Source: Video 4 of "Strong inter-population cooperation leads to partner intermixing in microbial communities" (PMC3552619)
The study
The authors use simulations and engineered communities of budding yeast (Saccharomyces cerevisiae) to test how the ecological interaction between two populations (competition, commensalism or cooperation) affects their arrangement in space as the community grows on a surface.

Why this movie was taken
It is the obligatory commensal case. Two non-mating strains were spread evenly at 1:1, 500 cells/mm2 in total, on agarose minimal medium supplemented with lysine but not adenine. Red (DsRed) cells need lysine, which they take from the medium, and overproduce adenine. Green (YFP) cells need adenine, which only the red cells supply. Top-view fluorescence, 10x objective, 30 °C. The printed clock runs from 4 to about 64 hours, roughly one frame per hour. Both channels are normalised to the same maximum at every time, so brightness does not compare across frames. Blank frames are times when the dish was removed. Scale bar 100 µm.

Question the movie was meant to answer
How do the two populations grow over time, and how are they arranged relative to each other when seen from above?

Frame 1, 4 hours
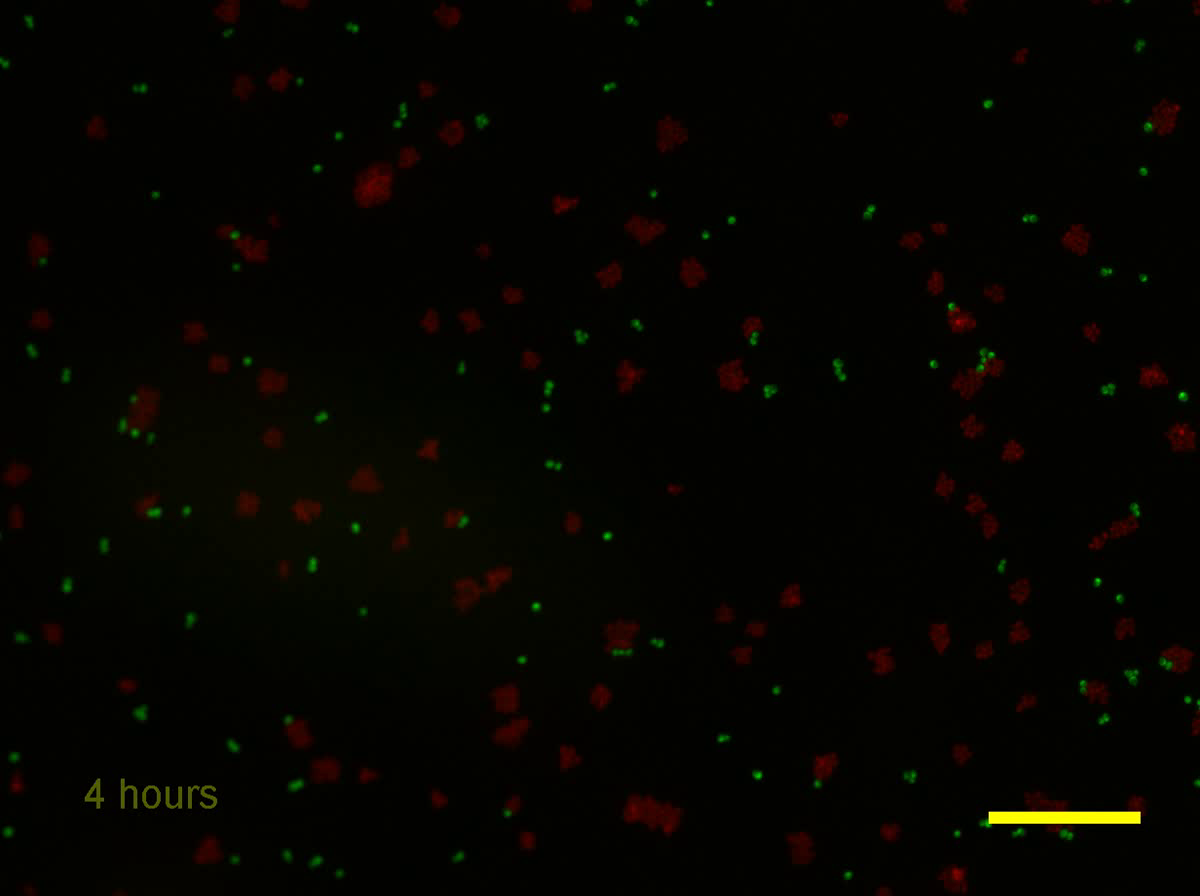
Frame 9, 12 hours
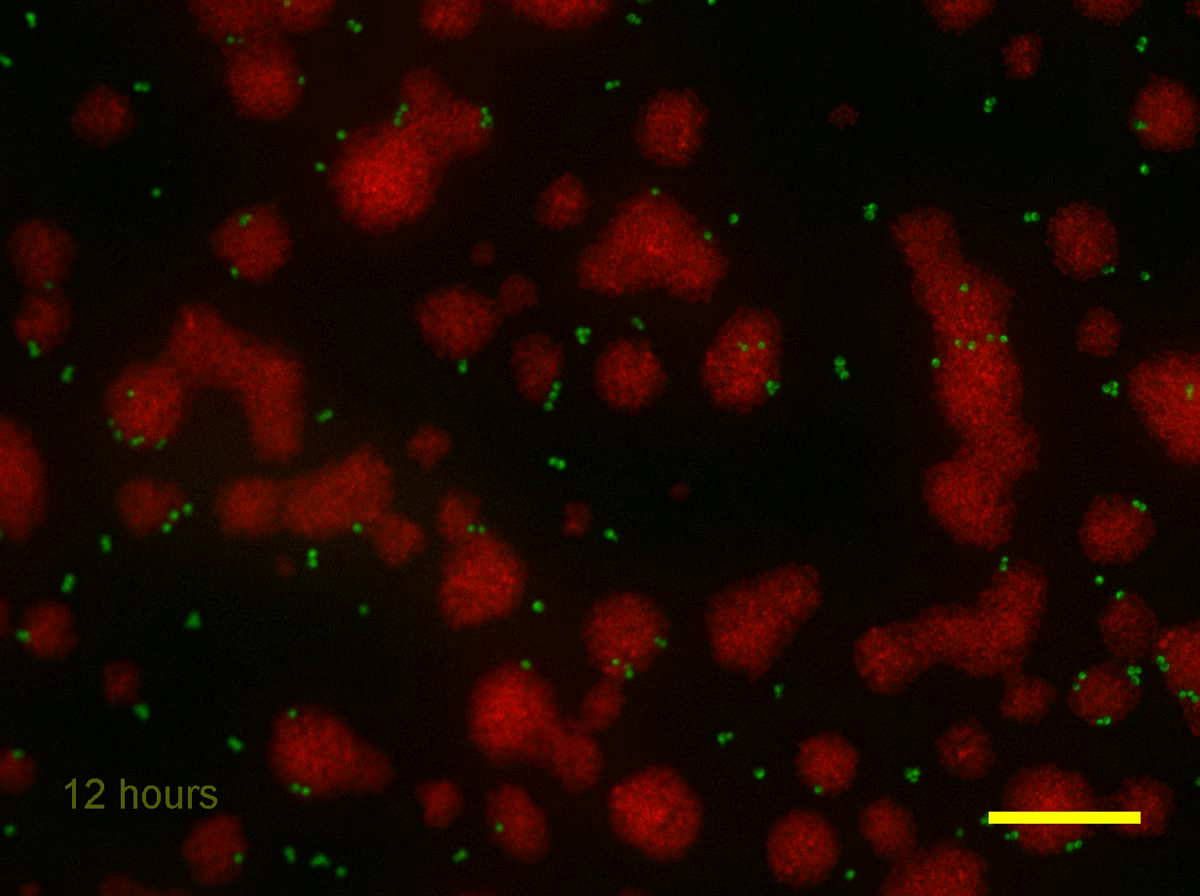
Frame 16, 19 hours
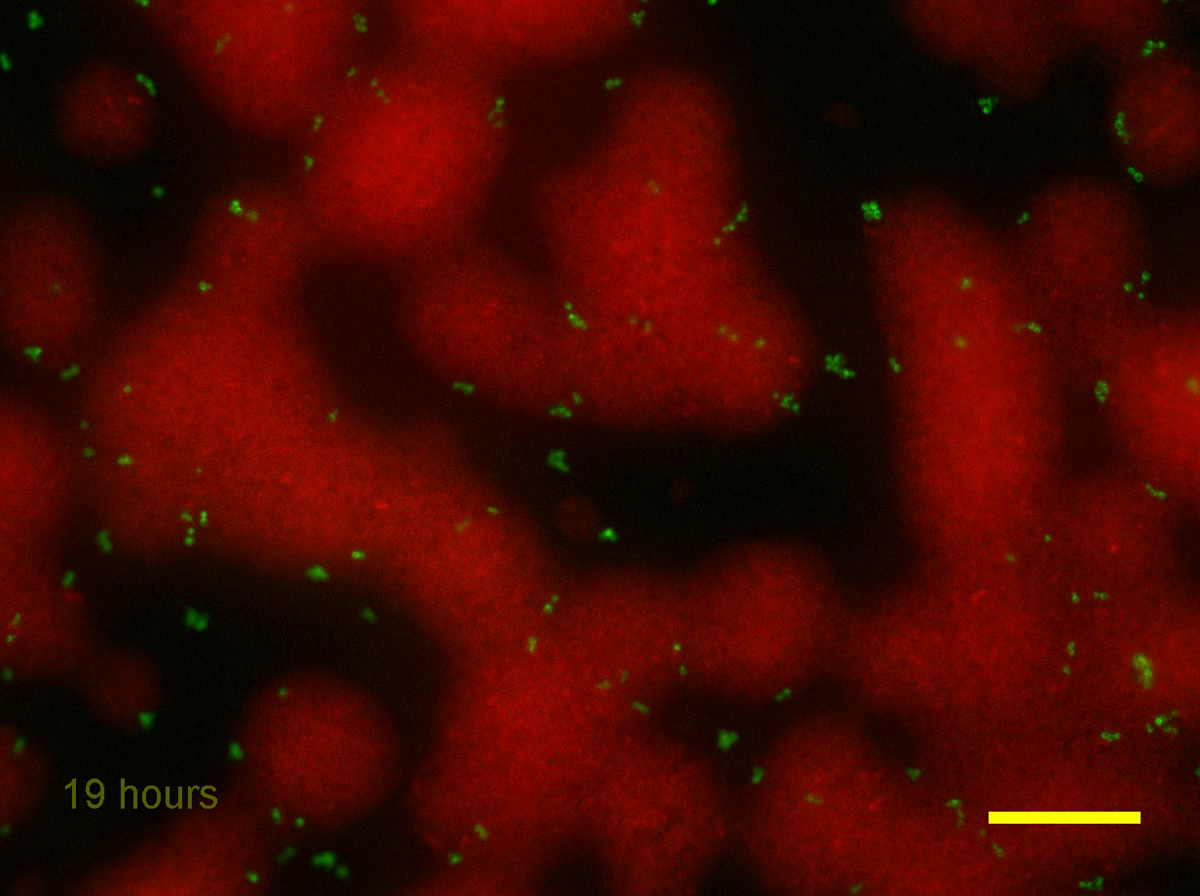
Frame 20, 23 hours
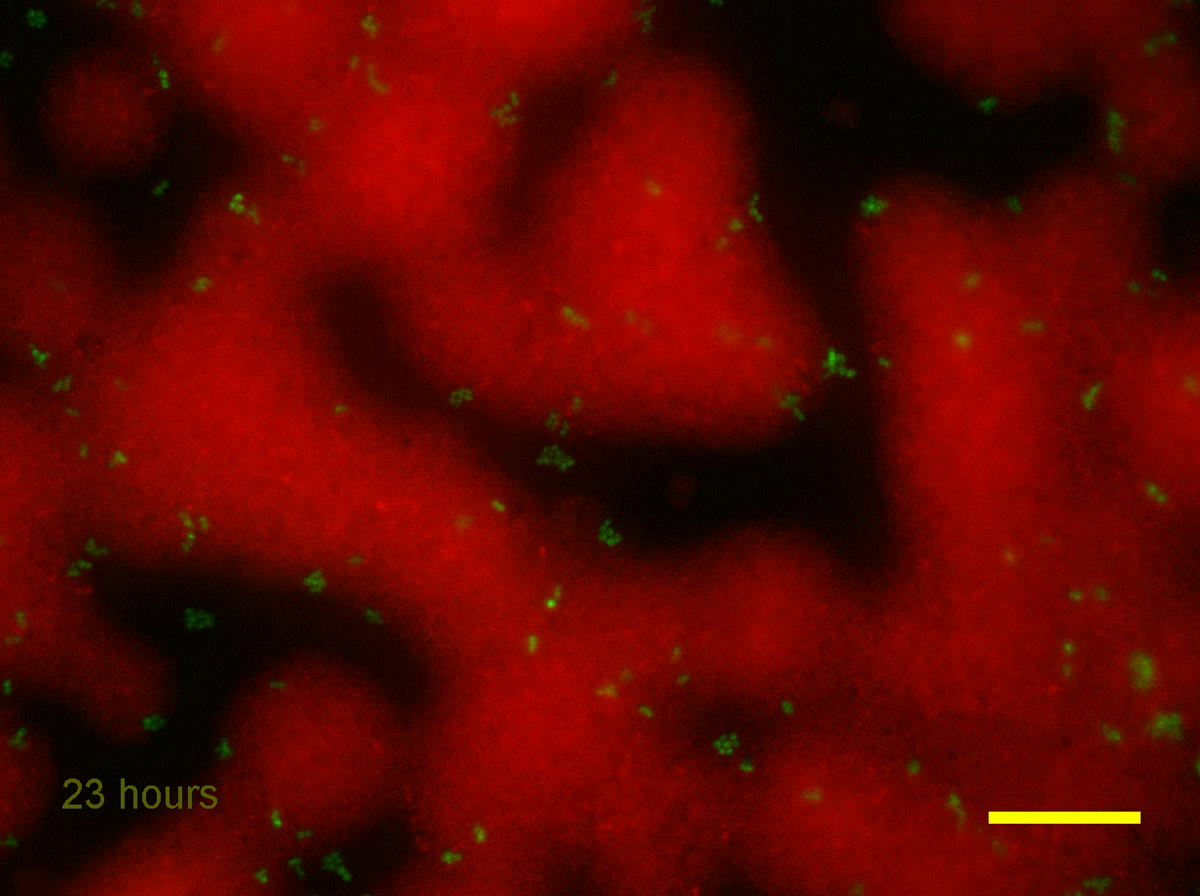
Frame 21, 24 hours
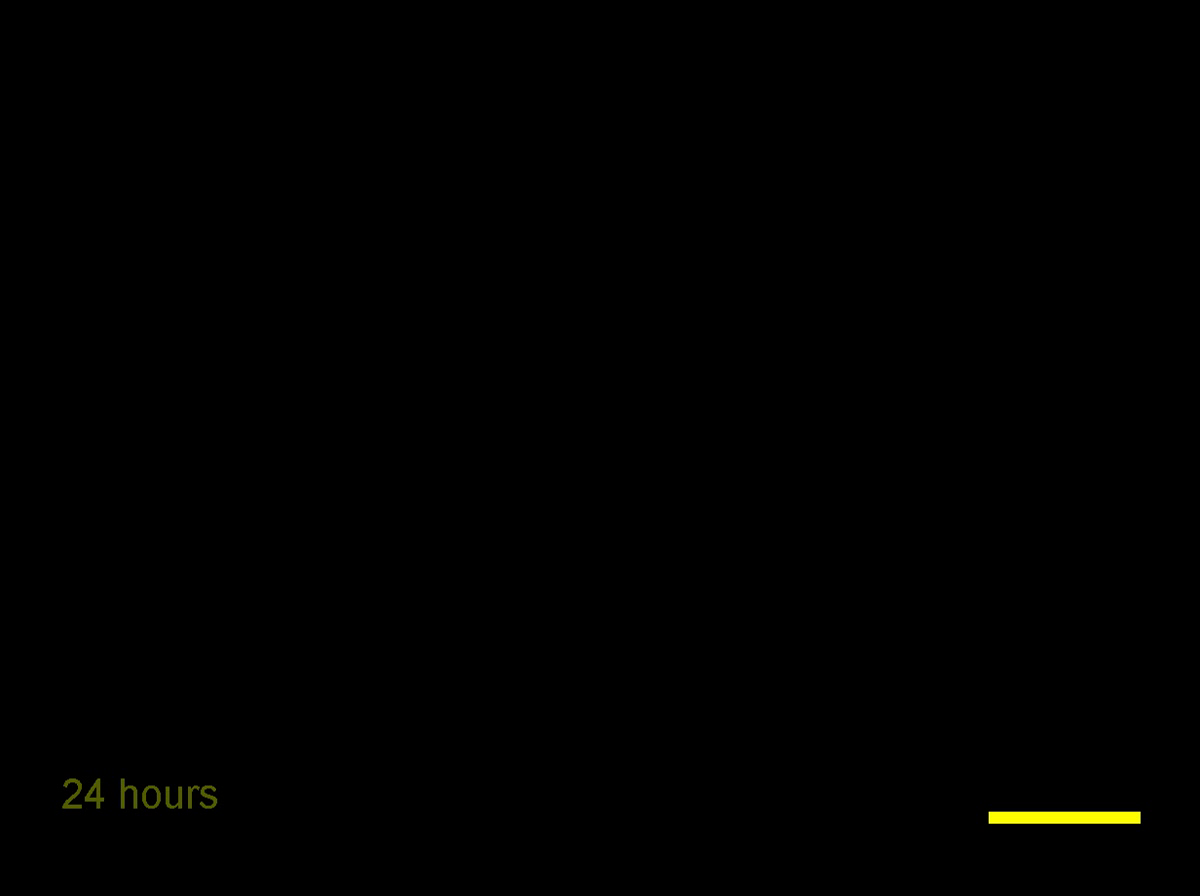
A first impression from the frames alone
A race against burial: YFP founders still at one or two cells near 21-23 hours are lost from view, while those with several cells become domes. Seen in frames: a lone YFP cell in the gap and another that touches the lone DsRed colony from 4 hours both stay at about one or two cells until 21-23 hours. Both are faint by 31-33 hours and then lost from view. Nearby founders with several cells by 21-23 hours become bright domes, including one string of cells already enclosed at a producer margin. Inference: early contact or enclosure does not decide the outcome. What matters may be whether a lineage gains enough cells before the producer layer thickens, so small differences in lag would become large differences in final patch size. The sample is small and followed by eye.

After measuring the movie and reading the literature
Small yeast founders are more often overgrown
In one movie of green yeast that depend on red yeast for adenine, 19 of 82 tracked green founders disappear from the top view as the red layer thickens; founders with one or two cells are lost more often, yet most of them still survive.

Green yeast here need adenine that only the red yeast supply, and the red yeast grow first, so a green founder waits for food from the layer that may cover it. The first reader saw two small founders vanish while larger neighbours became domes, and proposed a race decided by cell number at 21-23 h.

The observation is confirmed. I tracked all 97 founders and kept 82 with usable tracks. Nineteen are gone from the top view by 41 h and none clearly returns by 64 h. Scaling does not explain it, since equally dim survivors brighten in the same frames.

The race is only partly supported. Fifteen of 40 founders with one or two counted cells at 21 h are lost, against 4 of 42 with more (p = 0.004). But 23 of those 40 become sizeable domes, which partly meets the reader's refuting test, and 4 larger founders are lost. One cell against more makes no difference (3/12 against 16/70). Growth from 4 to 21 h is the same in lost and surviving founders, which speaks against small lag differences being amplified over that time. The size bias seems present at 4 h (AUC 0.68, p = 0.02), but that falls to p = 0.07 without doubtful tracks, and the cell count itself is not significant. Later, sharper prediction at 25 h is mixed with burial.

Position alone predicts little. Among small founders, 20 of 27 already on a supplier colony survive, against 5 of 13 elsewhere. This split is post hoc; 15 variants agree in direction, 2 pass 0.05. It is a lead, and would go against the reader's statement that early contact does not matter.

Burial is the best account, yet inferred. In its favour, 13 of 15 lost sites show a deeper red dip than 95% of random red sites, as if green cells remain below. Two sites do not, and nobody has sectioned these founders. Arrest of weak founders remains possible.

A cruder test shows the same tendency in Video 3 and, later, in Video 2, so it is not special to commensalism. The source paper says some green cells are pushed to the top but follows no founders. Founder contests set by lag and neighbours are published for E. coli, and burial of consumers behind a producer front is known from simulation. This is a new case of a known kind. Replicate fields with fixed gain, plus sections through lost sites, would decide it.

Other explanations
1. Intrinsic vigour: weak founders stop by themselves and are covered afterwards (about 15%). For: smaller at 4 h. Against: growth to 21 h is equal; 11, 12, 22, 82, 84 appear to add cells up to 21-25 h. Arrest after 25 h is not excluded.
2. Display scaling, bleaching or the focus change at the 23-25 h gap (under 5%). Against: equally dim survivors brighten in the same frames. Counts across the gap are not comparable.
3. Tracking or merging errors (about 10%). For: 62 and 37 were errors, 10, 32, 86, 97 doubtful. The 21 h result survives without them; the 4 h result does not reach 0.05 by integrated green or count.
4. Neighbours: lost founders have farther YFP neighbours (median 46 against 36 µm, p = 0.005). Post hoc, unexplained, and could compete with size.
5. Position alone: no effect in the full set (AUC 0.55-0.58, p>0.29), 0.68-0.69 at 19-21 h (p about 0.03) without doubtful tracks.

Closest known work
PMC4614474 (opened), nearest: tracks hundreds of E. coli founder lineages on agarose; final area depends on founder lag time and neighbour geometry. Same: founder-level contest for space. Differs: bacteria under a coverslip, neutral competition, no dependence on the partner that buries. Left as new: loss of 19 of 82 obligate consumers under their own supplier, with a size bias.
PMC7674409 (opened): cross-feeding range expansion; in simulation consumers encased by producers are buried behind the producer front. Differs: bacteria, radial front, no founder size.
PMC3823188 (opened): related yeast system; cells pile over partners. No founder fates in the passages read.
PMC11879117 (abstract only): first-contact time predicts cooperator success.
PMC4774936 (abstract only): aggregate shape affects fate in biofilm simulations.

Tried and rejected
21-23 h as a special threshold: not supported, AUC 0.68 at 4 h and 0.72 at 21 h, rising only as burial enters the measure. Faster early growth of winners: none. One cell against more at 21 h: no difference. Peak count at 19 h: not significant (AUC 0.59, p = 0.22). Distance to producer, local red and regional producer as sole predictors: none in the full set. Size-by-position interaction in logistic fits: none; adding position to size p = 0.05-0.4. Late return of lost founders: none clear to 64 h; their spots are later covered by neighbouring domes or stay red. Fixed-position test on the main movie: unreliable.

